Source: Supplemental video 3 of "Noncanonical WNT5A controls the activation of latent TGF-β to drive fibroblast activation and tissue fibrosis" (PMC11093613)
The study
The authors study how the noncanonical WNT ligand WNT5A acts on fibroblasts in fibrotic disease, using cultured human dermal fibroblasts and mice, and test the kinases JNK and ROCK as possible downstream mediators.

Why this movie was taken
It belongs to a set of spinning disk live recordings of human dermal fibroblasts before and up to about 60 to 90 min after adding recombinant WNT5A, alone or with a JNK or ROCK inhibitor. The text order suggests video 3 is WNT5A plus a ROCK inhibitor, but the file carries no treatment label and the condition is unsure; it could be WNT5A alone. Four panels show the same field, left to right: F-actin (red), vimentin filaments (green), microtubules (cyan) and merged. Yellow and white broken outlines are drawn on the images; the legend does not explain them. A clock in minutes is printed top left, but its left edge appears cut off, so sign or leading digits may be missing. No scale bar is visible.

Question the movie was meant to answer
Do cell shape and the three cytoskeletal networks change over time under this treatment, and if so where in the cell?

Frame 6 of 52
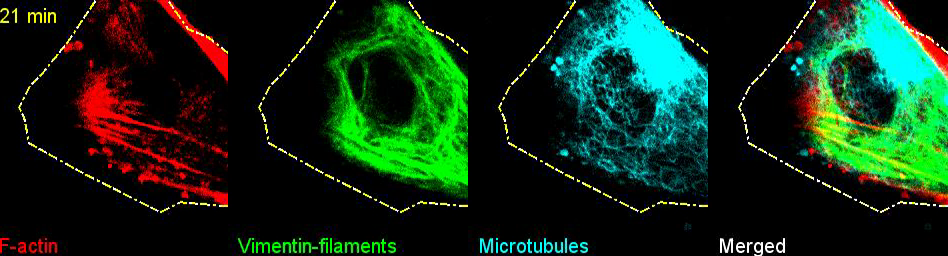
This dermal fibroblast, announced as unstimulated, holds its shape through three linked networks. Actin stress fibres, pulled by myosin II, put tension on adhesions to the substrate. Vimentin filaments form a tough, stretchable cage around the nucleus, and microtubules carry cargo and help set polarity. In other cells, microtubule loss releases GEF-H1, which activates RhoA and ROCK (PMC7399486), so changing one network can affect the others. WNT5A can signal through RhoA–ROCK and JNK, and the recording asks whether the cell and its skeleton remodel under WNT5A, perhaps with ROCK inhibited.

The cell has contractile architecture: stress fibres beside the nucleus converge on one edge, probably at adhesions, and a thick actin band lines the opposite margin. This argues against complete loss of ROCK-dependent tension at this moment. Vimentin encircles the dark nucleus, with one strand crossing it, perhaps in a surface groove, and runs parallel to the stress fibres. Microtubules are densest on one side of the nucleus, probably around the centrosome, and spread outward as a wavy mesh.

Small actin- and tubulin-positive bodies lie just outside the filament-rich area, possibly blebs or retraction remnants. The drawn outline extends well past the labelled networks, so it probably encloses thin, weakly labelled lamella. No WNT5A is present yet, so what follows until the ligand arrives is the cell's own baseline.

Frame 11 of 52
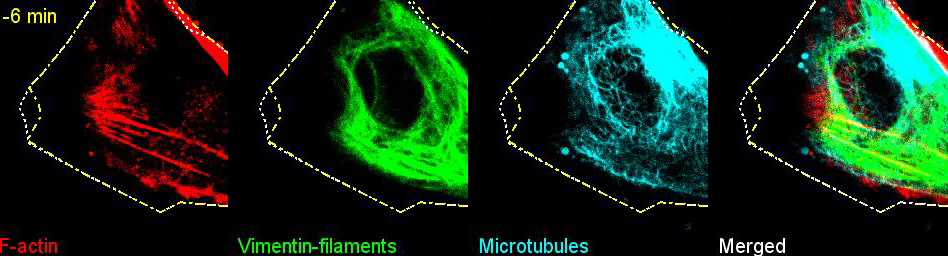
The fibroblast remodels a little before any WNT5A arrives, as the clock counts down to −6 min, so neither ligand nor, presumably, ROCK inhibitor added with it explains these changes. The contractile system is fairly steady, with stress fibres still converging on the same edge, as expected if myosin II tension and adhesions are intact.

Microtubules turn over fastest. Their mesh around and across the nucleus is redrawn at each new image, more than vimentin or the stress fibres are, consistent with dynamic instability and sliding, while the dense juxtanuclear array stays put. The vimentin cage persists, though its strand over the nucleus shifts, perhaps through nuclear movement or a focal change. Actin-rich bodies along the lower margin mostly disappear, perhaps retracting blebs, whereas nearby tubulin-positive ones remain.

The white outline marks the starting edge and the yellow the current one, so the thin tip has withdrawn locally and the opposite margin has advanced slightly. Vimentin's leading end draws in a little too, which supports a real but small retraction. The evidence is thinner than the clock suggests, because the picture at −9 min repeats the one at −12 min while its outline is drawn further in. The baseline is therefore local, slow retraction at the tip, seen at only a few separate moments.

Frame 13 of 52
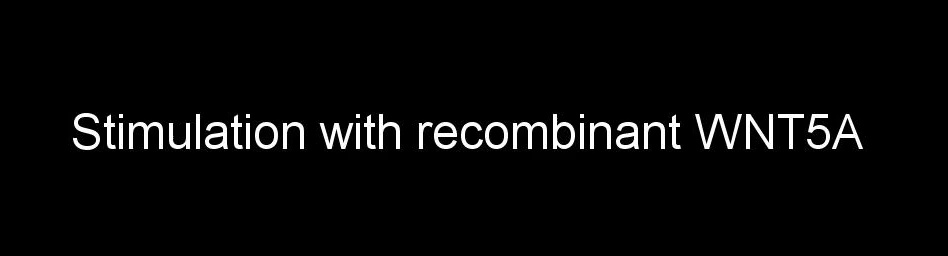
The fibroblast enters stimulation from a contractile baseline, with stress fibres running to one edge, an intact vimentin cage and a mesh of microtubules over the nucleus. The −3 min picture is the −6 min one shown again in all three networks, so it cannot show whether the cell was still or moving just before the ligand, and it says nothing about how long individual microtubules last.

WNT5A is now announced as added, though no cell is shown at this moment. In other cells it engages Frizzled and ROR receptors, and Dishevelled can then activate RhoA–ROCK, raising myosin II tension within minutes, and Rac–JNK. The announcement names no inhibitor, but the two companion recordings, in a set that includes inhibitor conditions, carry the same words, so it does not reveal the treatment. An unmentioned pretreatment remains possible, although the stress fibres already present argue against strong ROCK inhibition before the ligand.

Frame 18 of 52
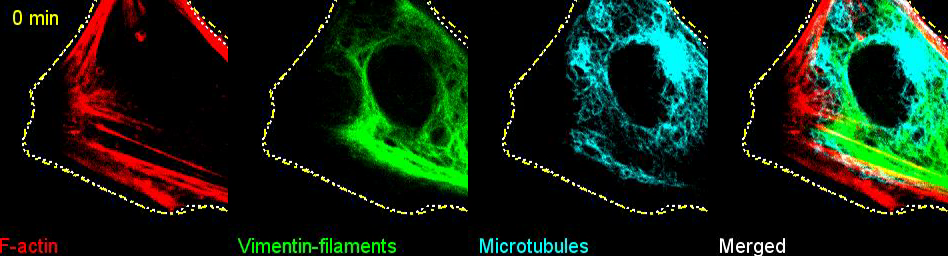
The fibroblast at 0 min looks very different from its last baseline image, which makes this a new starting point rather than a response that can be credited to WNT5A. Thick actin bundles now line the flank and the lower margin, where actin was sparse before, and stress fibres run from beside the nucleus into an actin-rich corner. Vimentin reaches less widely, and the nucleus has lost the crossing vimentin strand and the overlying microtubule mesh. All of this appears together across the break for adding the ligand. A focal plane nearer the substrate would bring ventral stress fibres into view and put the top of the nucleus out of reach, and a pause of unknown length, or even a different cell, is also possible. Such a wholesale change between consecutive three-minute images is not seen elsewhere in the baseline.

The bundles suggest that myosin II tension and anchorage are intact, which argues against strong ROCK inhibition at this moment. A dense vimentin bundle runs alongside and partly overlaps the stress fibres below the nucleus. In other cells plectin links vimentin to actin bundles (PMC5358333), letting it share and steady the load. Microtubules are densest on one side of the nucleus, probably near the centrosome, and become sparse toward the actin-rich edge.

The edge reference was reset here, so later separation of the two outlines reports movement after stimulation.

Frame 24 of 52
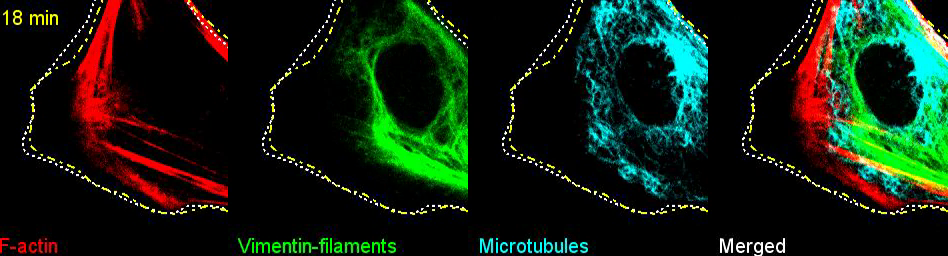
The fibroblast begins a slow, local retraction, with its cytoskeleton moving inward together. The current outline falls inside the 0 min one along the upper-left margin and around the corner, noticeably from about 6 min and further by 18 min. The lower margin barely moves, so drift of the whole field is an unlikely explanation.

Beneath the retreating edge, F-actin shifts toward the nucleus and its loose streaks gather into thicker bundles and a compact corner mass. Stress fibres still run from this corner, while the outermost lower actin band looks weaker. Vimentin's leading end, the nearby microtubule border and the nucleus shift the same way, as expected if the networks are mechanically linked.

Myosin II contraction with partial adhesion release probably drives this, perhaps through RhoA–ROCK. Effective ROCK inhibition should instead thin the internal fibres, and one thick fibre holds, so the behaviour leans toward active ROCK. The tip was already withdrawing locally before stimulation, however, so timing cannot prove cause. Microtubules crossing the nucleus come and go, supporting focal or short-term variation over lasting loss.

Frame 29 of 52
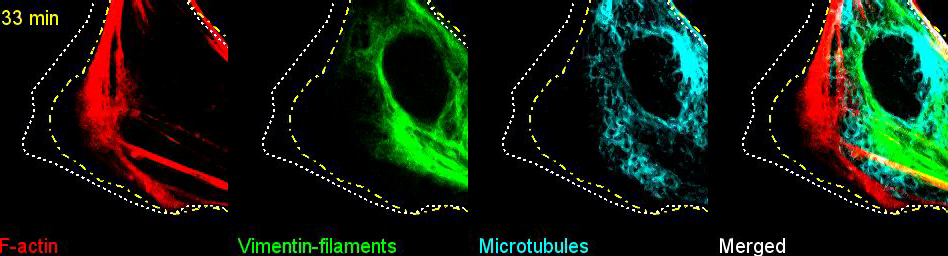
The fibroblast's retraction speeds up and spreads to the tip, in steps. The current outline holds until about 21 min, cuts inward along the upper flank at 24 min, then draws in around the whole tip by 27 min and changes little through 33 min. The left part of the lower margin, nearly still before, now retreats too, while its far end stays fixed.

A step followed by a pause suggests that adhesions under tension released in sequence, flank before tip, and that the remaining anchorage then held. The dense actin corner moves much less than the edge, so the thin periphery is mainly collapsing onto it. Actin there forms a broader, denser mass, and one thick stress fibre persists while a thinner one nearer the nucleus breaks up, probably as load is redistributed. The microtubule border, vimentin front and nucleus shift modestly inward, consistent with coupling.

Persistent thick fibres still favour active ROCK, though adhesion turnover alone could also free the edge.

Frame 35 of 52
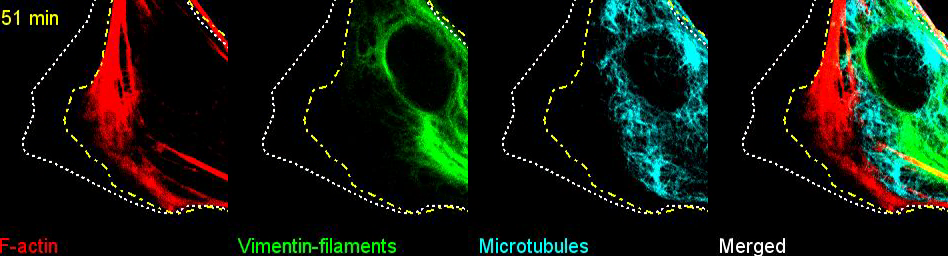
The fibroblast retracts in another step and then shifts tension between anchors. Its tip draws in by about 39 min and then holds. From 45 min the upper flank curves inward against its thick actin bundle, leaving a blunt corner. In other cells, contractile edges bow inward like this between adhesions, so the corner probably still grips the substrate. The far lower margin stays anchored.

Inside, the once-persistent thick stress fibre loses its link to the corner actin by 39 min. Its free end then pulls back and the fibre thins, suggesting local disassembly or load passing to the margin bundles. Vimentin's front withdraws toward the nucleus, most clearly by 51 min, while microtubules move less and occupy the space between it and the corner. The coupling between networks is therefore partial. In other fibroblasts, inward-flowing actin bundles carry vimentin toward the nucleus through plectin (PMC5358333), which could explain why vimentin goes further. Microtubules are again visible over the nucleus.

Losing an internal fibre while the margin bundles stay does not settle ROCK's state: in cultured fibroblasts ROCK inhibition disrupts central fibres and affects peripheral ones less (PMC7415145). Continued inward pulling on the edge nevertheless suggests that contraction has not stopped.

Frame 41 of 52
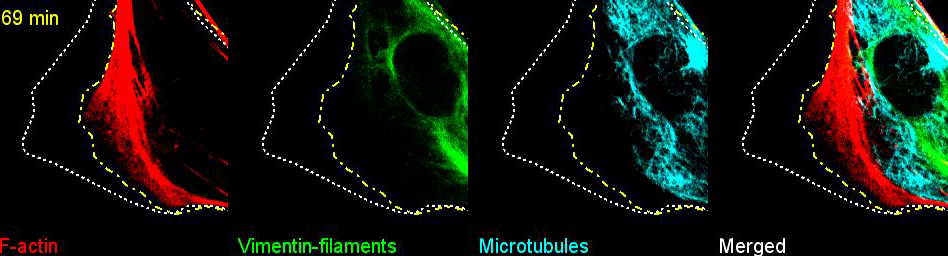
The fibroblast shifts its actin from internal stress fibres into one cable around the retracting corner. The loose corner actin condenses gradually and by 69 min forms a continuous thick arc joining the flank to the still-anchored lower margin. The fibre whose end had pulled free thins, mostly between 57 and 69 min, until only faint streaks remain near the nucleus, while the lower marginal bundle strengthens. Labelled actin in the field stays about the same overall, so redistribution fits better than net loss. Myosin II probably compacts and aligns the cortical bundles while unloaded fibres disassemble. The edge draws in only modestly, and a weakly labelled actin rim stays outside the arc.

Vimentin's dense bundle narrows and withdraws past the nucleus, though bleaching may add to its dimming. The microtubule border also leaves the corner, and some microtubules align alongside the nucleus, which shifts slightly inward.

ROCK inhibition in cultured fibroblasts also removes central fibres while sparing peripheral ones, which rely more on MLCK (PMC7415145), so the pattern fits partial inhibition. That loss is usually prompt, however, and here it is slow and comes with an edge still being pulled in, which fits contraction at least as well.

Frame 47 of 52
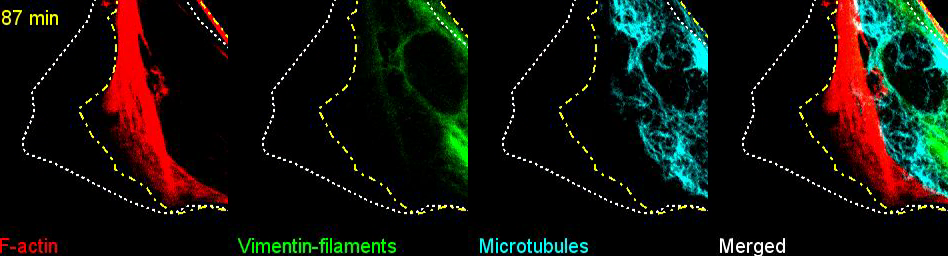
The fibroblast's retraction moves from the flank to the lower side of the corner, narrowing the corner to a point. The point barely moves while the margin below it hollows inward, mostly between 69 and 81 min, so it probably still holds on as a small adhesion or retraction fibre. By 87 min its dense actin has pulled away from the outline there, leaving little labelled actin.

The actin cable broadens and straightens inward, as the last streaks below the nucleus vanish. Actin now bears mainly on the periphery, which fits either partial ROCK inhibition or WNT5A-driven contraction. Actin remnants beside the nucleus curl into a persistent small ring, perhaps a collapsed, unloaded fibre or actin around a vacuole.

A few microtubules extend into the cable near this ring, so the microtubules are not simply withdrawing. The nucleus shifts inward and the opposite margin advances slightly while the lower anchor holds, suggesting the cell body is moving away from this retracting side.

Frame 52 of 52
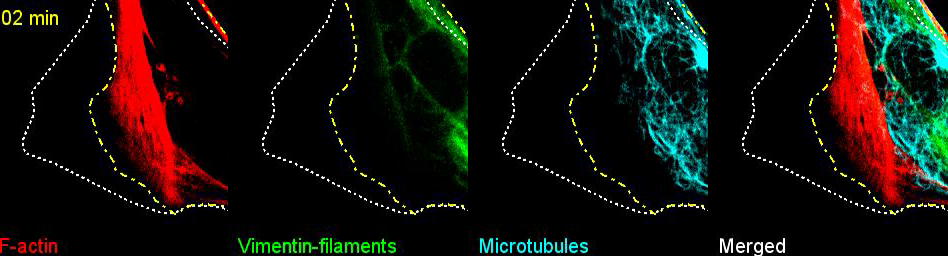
The fibroblast ends the recording with its retracted corner largely settled. The outline holds until 99 min, then the point rounds off by 102 min, as expected if its last small adhesion or retraction fibre let go, although a drawn outline may make this look abrupt. The lower anchor still holds.

The actin cable stops narrowing. Its protruding clump at the corner smooths into a broad band of lengthwise fibres, while actin near the lower anchor loosens into separate strands that fan in toward the cell body. Tension is probably being redistributed along the band, with little further shortening. The actin ring breaks into a few spots, some of them tiny rings, but the dark oval gap it surrounded remains, bordered by vimentin and microtubules. A vacuole shedding its actin coat and a collapsing fibre remnant are therefore both possible.

Microtubules line up along the cable's inner face, clearly by 93 min and still at the end, perhaps guided by it. The nucleus keeps moving away from this side. Vimentin stays sparse there; a faint strand follows the cable's inner edge but lies over its brightest actin, so signal leaking from the actin label cannot be excluded.

Peripheral actin has outlasted the original internal stress fibres, but this cell alone cannot separate WNT5A from WNT5A with partial ROCK inhibition.

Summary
This dermal fibroblast balances actomyosin tension against adhesions, while vimentin cages the nucleus and microtubules spread from a dense juxtanuclear array. Before WNT5A (about −21 to −3 min) its stress fibres persisted and its tip withdrew slightly, but the −9 and −3 min images repeat earlier ones, so this baseline is short. Thick marginal actin bundles first appear at 0 min, across the break, with a probable change of focus or an unknown pause. One corner then retracted in steps. The edge moved inward from about 6 min, jumped at 24–27 min and again by 39 min, and bowed inward along the flank by 51 min. The lower side hollowed mainly at 69–84 min, and the point rounded off by 102 min. The far lower anchor held throughout, so adhesions probably released in sequence.

Meanwhile actin was reorganised. The main stress fibre beneath the nucleus lost its link to the corner by 39 min and was mostly gone by 69 min, while marginal actin condensed into a continuous arc, then a broad band. Vimentin withdrew toward the nucleus. Microtubules left the corner but later aligned along the band. The near side of the nucleus moved steadily inward by over half a nuclear width and the opposite margin advanced slightly, suggesting the cell body was moving away from the retracting side.

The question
Partly answered. Cell shape and all three networks change, mainly at one corner: the edge retracts (frames 24–52), actin shifts from internal fibres to a peripheral band (frames 29–52), vimentin pulls back (frames 35–41, with bleaching possibly contributing), and microtubules withdraw less and later line the band (frames 41–52). By 81 min the edge has moved on average about 10% of the field width, against about 1% in the two companion cells, which carry the same announcement. The condition is not labelled, but the authors' legend describes WNT5A without inhibitor as contraction with stress fibres at the contractile pole, vimentin retraction and tubulin loss, and this cell fits that best, despite its place as video 3. Peripheral bundles outlasting central fibres would also fit partial ROCK inhibition. WNT5A is not shown to be the cause, because local retraction preceded it (frames 6–11), the recording is broken at the addition, and there is one cell and no vehicle control.

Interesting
1. Stress fibres disappear internally while a marginal band thickens, with total labelled actin nearly constant. Load, or actin itself, may pass from one population to the other. In cultured fibroblasts ROCK governs central and MLCK more the peripheral bundles (PMC7415145). The pattern is clear, the mechanism uncertain. Phospho-myosin imaging, traction-force microscopy, laser cutting and separate ROCK and MLCK inhibitors would test it.

2. Vimentin withdraws further than microtubules between about 39 and 51 min, so the two networks can partly uncouple. Actin bundles flowing inward may drag vimentin through plectin, and in dermal fibroblasts lowering vimentin raises GEF-H1 phosphorylation, a change that promotes RhoA activity and stress fibres in related cells (PMC5358333), so vimentin-poor cortex might contract more. Confidence is moderate for the separation, low for the cause: vimentin dims by about three quarters over the recording, also far from the corner. Low-bleach imaging, phospho-vimentin staining and plectin knockdown would help.

3. Retraction proceeds by steps and pauses around a fixed lower anchor, with slight advance opposite. This could be sequential adhesion release during repolarisation. Confidence is moderate, since outlines are hand-drawn and one was redrawn over a repeated image. Paxillin and membrane markers, with whole-cell tracking in WNT5A, vehicle and inhibitor groups, would show whether adhesion loss precedes each step.

